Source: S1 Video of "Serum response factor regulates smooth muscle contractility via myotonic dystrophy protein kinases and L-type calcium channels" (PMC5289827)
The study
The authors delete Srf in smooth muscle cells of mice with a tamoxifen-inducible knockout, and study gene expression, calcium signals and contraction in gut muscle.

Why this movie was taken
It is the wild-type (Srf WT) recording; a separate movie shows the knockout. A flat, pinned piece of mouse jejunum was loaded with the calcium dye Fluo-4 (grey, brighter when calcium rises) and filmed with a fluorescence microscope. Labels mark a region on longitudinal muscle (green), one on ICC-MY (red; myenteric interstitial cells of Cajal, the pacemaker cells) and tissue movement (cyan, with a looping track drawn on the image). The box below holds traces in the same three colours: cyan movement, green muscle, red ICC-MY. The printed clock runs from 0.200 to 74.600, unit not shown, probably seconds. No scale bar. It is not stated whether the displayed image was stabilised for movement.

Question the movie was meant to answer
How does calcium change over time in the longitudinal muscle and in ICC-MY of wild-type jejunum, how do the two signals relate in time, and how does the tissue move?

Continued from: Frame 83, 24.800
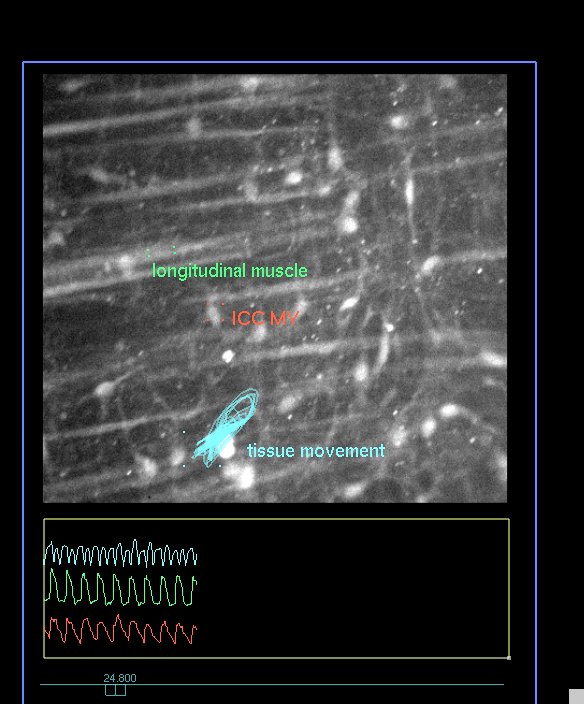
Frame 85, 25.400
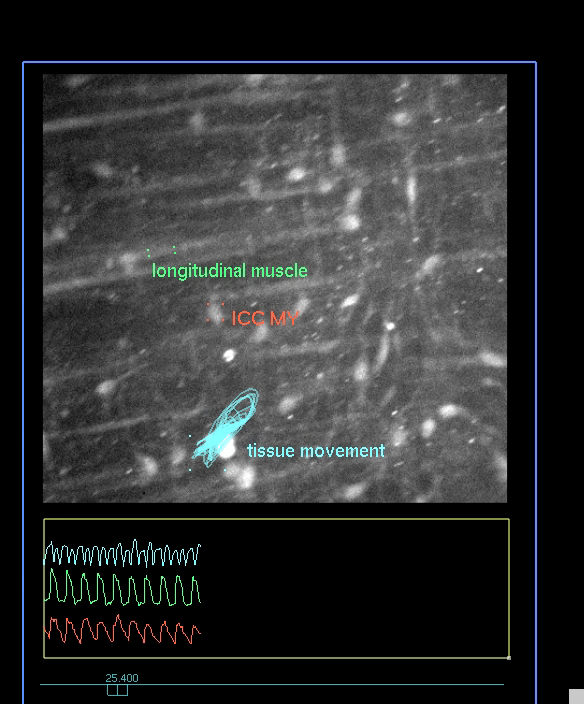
The jejunal sheet ends its tenth activation and turns from contraction to recoil. Longitudinal fibres dim at 25.100 and again at 25.400, when the muscle trace is almost at baseline, probably because L-type entry has stopped and SERCA and plasma-membrane pumps are removing calcium. The fibres beyond the marked muscle, recruited first in this cycle, are not clearly the first to fade. Recovery may therefore depend on each cell's plateau duration and calcium clearance, although resting dye brightness also differs between fibres.

The marked ICC-MY stays distinct at 25.100 while muscle fades, and its body is still visible, though blurred, at 25.400, with its trace only partly down. Its release again outlasts muscle calcium, as expected if it supports the late slow-wave plateau.

Puncta are sharp and round at 25.100, then streak by 25.400 as the movement marker starts back. Shortening thus halts while muscle calcium is still falling, and recoil starts as it nears baseline, as cross-bridges probably detach.

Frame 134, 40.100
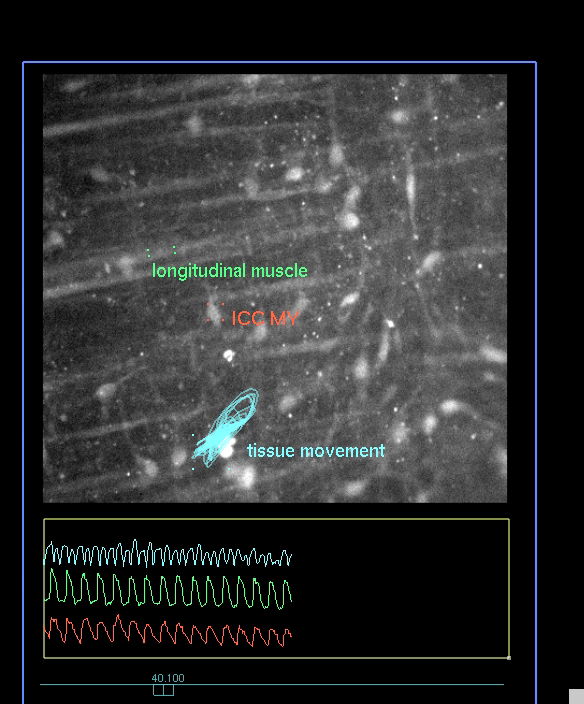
The jejunal sheet holds its pace: longitudinal muscle has fired six more times since the tenth cycle, about 2.5 clock units apart, so the slow-wave drive to the coupled muscle remains steady.

In this sixteenth cycle the order is intact. Fibres are dim at 38.600, bright across the field at 38.900 and nearly dim by 40.100. The marked ICC-MY sharpens at 39.500–39.800 and is still visible at 40.100, again outlasting muscle calcium. Puncta streak through 39.500 and are round by 39.800–40.100, as shortening halts while muscle calcium falls.

Both calcium traces have drifted slightly downward, troughs as well as peaks, while the muscle swing is little changed since the tenth cycle. Fluo-4 bleaching or dye loss explains that more simply than weaker calcium entry. The movement swings, however, have become smaller. Similar muscle calcium may now produce less force, perhaps through lower myosin calcium sensitivity, but changed pull from neighbouring tissue could also reduce displacement.

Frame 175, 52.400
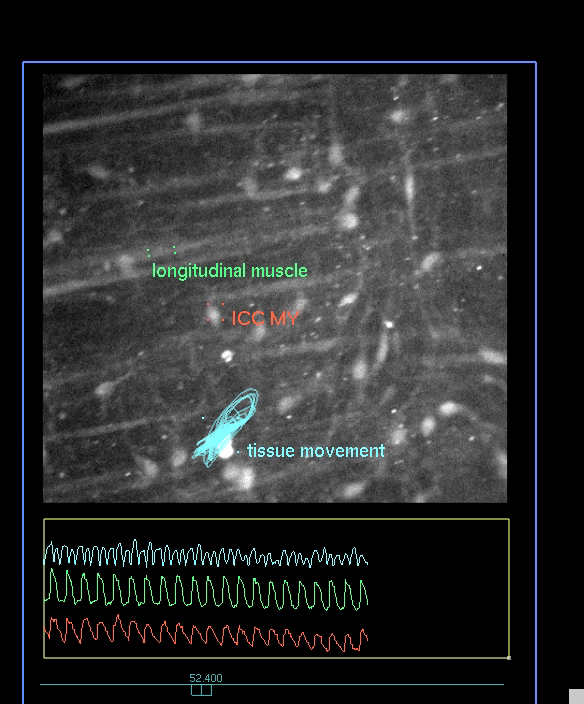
The jejunal sheet keeps its pace through five more slow-wave responses, still about 2.5 clock units apart. In the twenty-first, longitudinal fibres are dim at 50.900, bright across the field at 51.200 and nearly dim by 52.400. Fine curving processes appear with the muscle at 51.200 and fade from 51.800, whereas the marked ICC-MY is clearest at 51.500–52.100 and outlasts most fibres. This repeats the early network signal seen at 21.500 and probably reflects local release, though nerve or circular muscle processes remain possible.

Two upstrokes are caught partway, at 43.700 and 46.100. Both show the same direction of spread as at 23.900, so the slow wave seems to enter this patch from a stable side.

The muscle swing is almost unchanged since 40.100, so calcium entry and clearance seem well balanced. The ICC-MY peaks sag and then partly recover in the latest cycle. Bleaching cannot explain that recovery, so changing focus or variable store release must also contribute.

Movement swings alternate between larger and smaller but keep shrinking overall, the twenty-first reaching less than half the size of the tenth. Alternation with such steady muscle calcium fits variable pull from neighbouring tissue at least as well as falling force.

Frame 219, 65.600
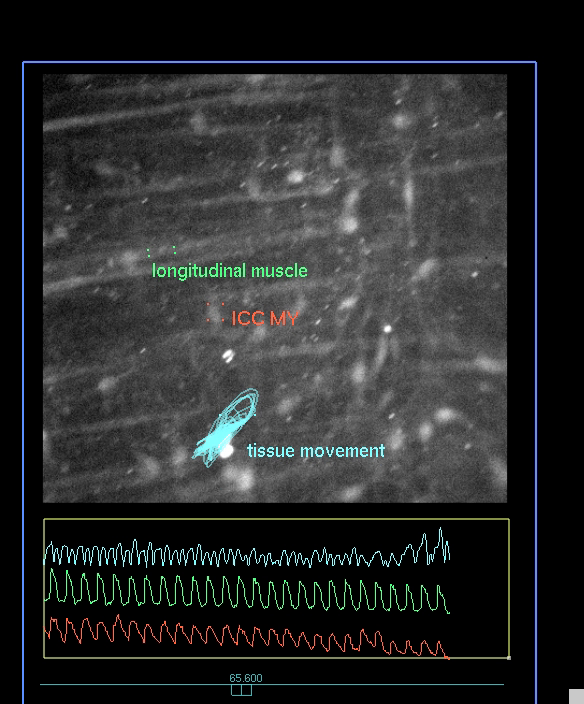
The jejunal sheet keeps its pace through five more slow waves, still about 2.5 clock units apart, while the marked ICC-MY shows less visible calcium. Its peaks drop after about 54 and stay low, and its body is faint even at 65.000, when puncta are sharp. A nearby cell with a slender process still brightens, but it too brightens less than early on. A loss shared by two cells fits a change of focus or dye better than failing release in one, and the muscle swing, only moderately smaller, shows that pacing reaches it as before.

In the twenty-sixth response, fibres around the marked muscle are bright at 63.500 while those past the ICC-MY stay dim until 63.800, the same direction of spread as at 23.900. Puncta are still round at 63.500, so calcium again precedes movement.

Movement is smallest around 56–59, then becomes the largest so far, but not simply through stronger contraction: the tissue is first drawn opposite to its main swing until 64.100, then reverses, reaching the other end by 65.000. Neighbouring tissue or circular muscle probably now pulls out of step.

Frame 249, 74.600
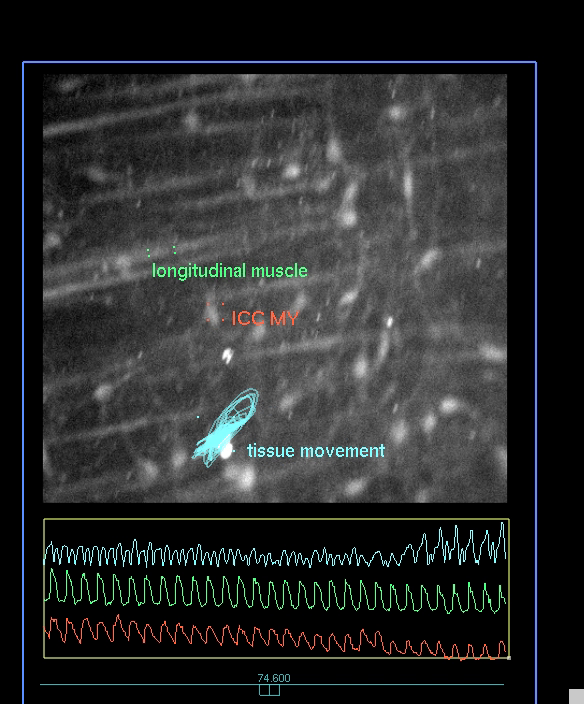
The jejunal sheet fires four more slow-wave responses, making 30 with an average spacing of 2.5 clock units, so its pacing stays steady to the end. In the last cycle, longitudinal fibres are still mostly dim at 73.400, brightest at 73.700, fading from 74.000 and nearly back to baseline around the marked muscle by 74.600, as L-type entry probably ends.

The marked ICC-MY is diffuse at first, then distinct at 74.300–74.600 as muscle dims, and the neighbour with a slender process recovers with it. In the preceding cycle neither stood out. Late release is therefore still present, and the weak signals before it more likely reflect focus or motion than lost release.

The tissue is at rest at 73.400, swings one way until 74.000, then reverses and is still moving at 74.600. Movement stays large although muscle calcium swings are no larger than at the start, and mostly smaller. Calcium in this patch therefore appears to set when the tissue moves, while circular muscle and neighbouring pull probably help set how far and in which direction.

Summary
In this wild-type jejunum, electrically coupled longitudinal muscle and interstitial cells run a steady slow-wave rhythm: 30 calcium transients between 1.1 and 74.6, averaging 2.5 clock units apart. If the unit is seconds, that is 24 per minute, close to the 27 per minute of release clusters in mouse jejunal ICC-MY (PMC7093646). In each cycle muscle fibres brighten within about 0.3 units, stay above half-height for 0.8–1.2, then dim. Frames that catch the upstroke partway (such as 1.100, 23.900, 33.800, 43.700, 46.100, 58.400 and 63.500) all show activation crossing the sheet in one direction. Through the first 20 cycles the marked ICC-MY is clearest 0.6–1.2 units after the muscle upstroke, and it outlasts the muscle.

The tissue starts moving with or just after the muscle rise, turns as calcium falls, recoils and usually rests. From other work, ICC-MY store release opens Ano1 channels, and gap junctions carry depolarisation to muscle, where L-type entry activates myosin. None of these molecules is tested here.

Pacing persists while both calcium traces drift down, most simply from dye loss or bleaching. Movement shrinks from about 25, unevenly, to a minimum near 51–59, then grows and changes direction after about 60.

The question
The movie answers partly. It clearly shows regular calcium transients in muscle and, until about 55, in ICC-MY at the same rate, one ICC-MY rise per muscle transient. Muscle rises abruptly; the marked ICC-MY peaks later and lasts longer (11.300–12.200, 24.200–25.400). Its late signal is too weak to separate reliably from muscle light, although the last cycle (74.300–74.600) again looks delayed. Movement follows muscle calcium (23.900–25.100), swinging out, pausing and recoiling once per cycle; the two humps in its trace mark the two ends of that swing.

It does not show which cell initiates: both traces often turn up within one 0.3-unit step, muscle light may enter the ICC-MY region, and an early small release could be missed. In mouse colon, submucosal ICC lead muscle by about 56 ms and muscle calcium leads movement by about 120 ms (PMC7806270), delays this sampling would miss if the unit is seconds. Movement is tracked at one point, so it cannot separate local shortening from pull. The image appears stabilised, but only locally, and focus still varies.

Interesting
1. Fine processes brighten with muscle (21.500, 51.200), whereas the marked ICC-MY body peaks later. Release may begin in network processes and sustain the plateau in bodies. Moderate confidence in the timing, low in cell identity. Test: a Kit-driven calcium indicator with fast imaging, with and without L-type blockade.

2. Movement decouples from calcium size. Swings near 51–59 are under 60% of those in the first ten cycles, while muscle calcium swings are almost unchanged, and later swings exceed the early ones. The path also turns, from about 20–30° off the fibre axis early to about 40–55° after 60; puncta, which keep their places among the cells and so report tissue motion, streak near the fibre axis at 0.200 and 17.900 but nearly across it at 74.600. Circular muscle or neighbouring pull may contribute more late on. The change is fairly certain, its cause is not. Test: image both layers while measuring force on two axes.

3. Activation spreads in the same direction in every partial frame from 1.100 to 63.500, suggesting a stable pacemaker side. Moderate confidence in the direction, low in the speed and origin. Test: wide-field, high-speed mapping.

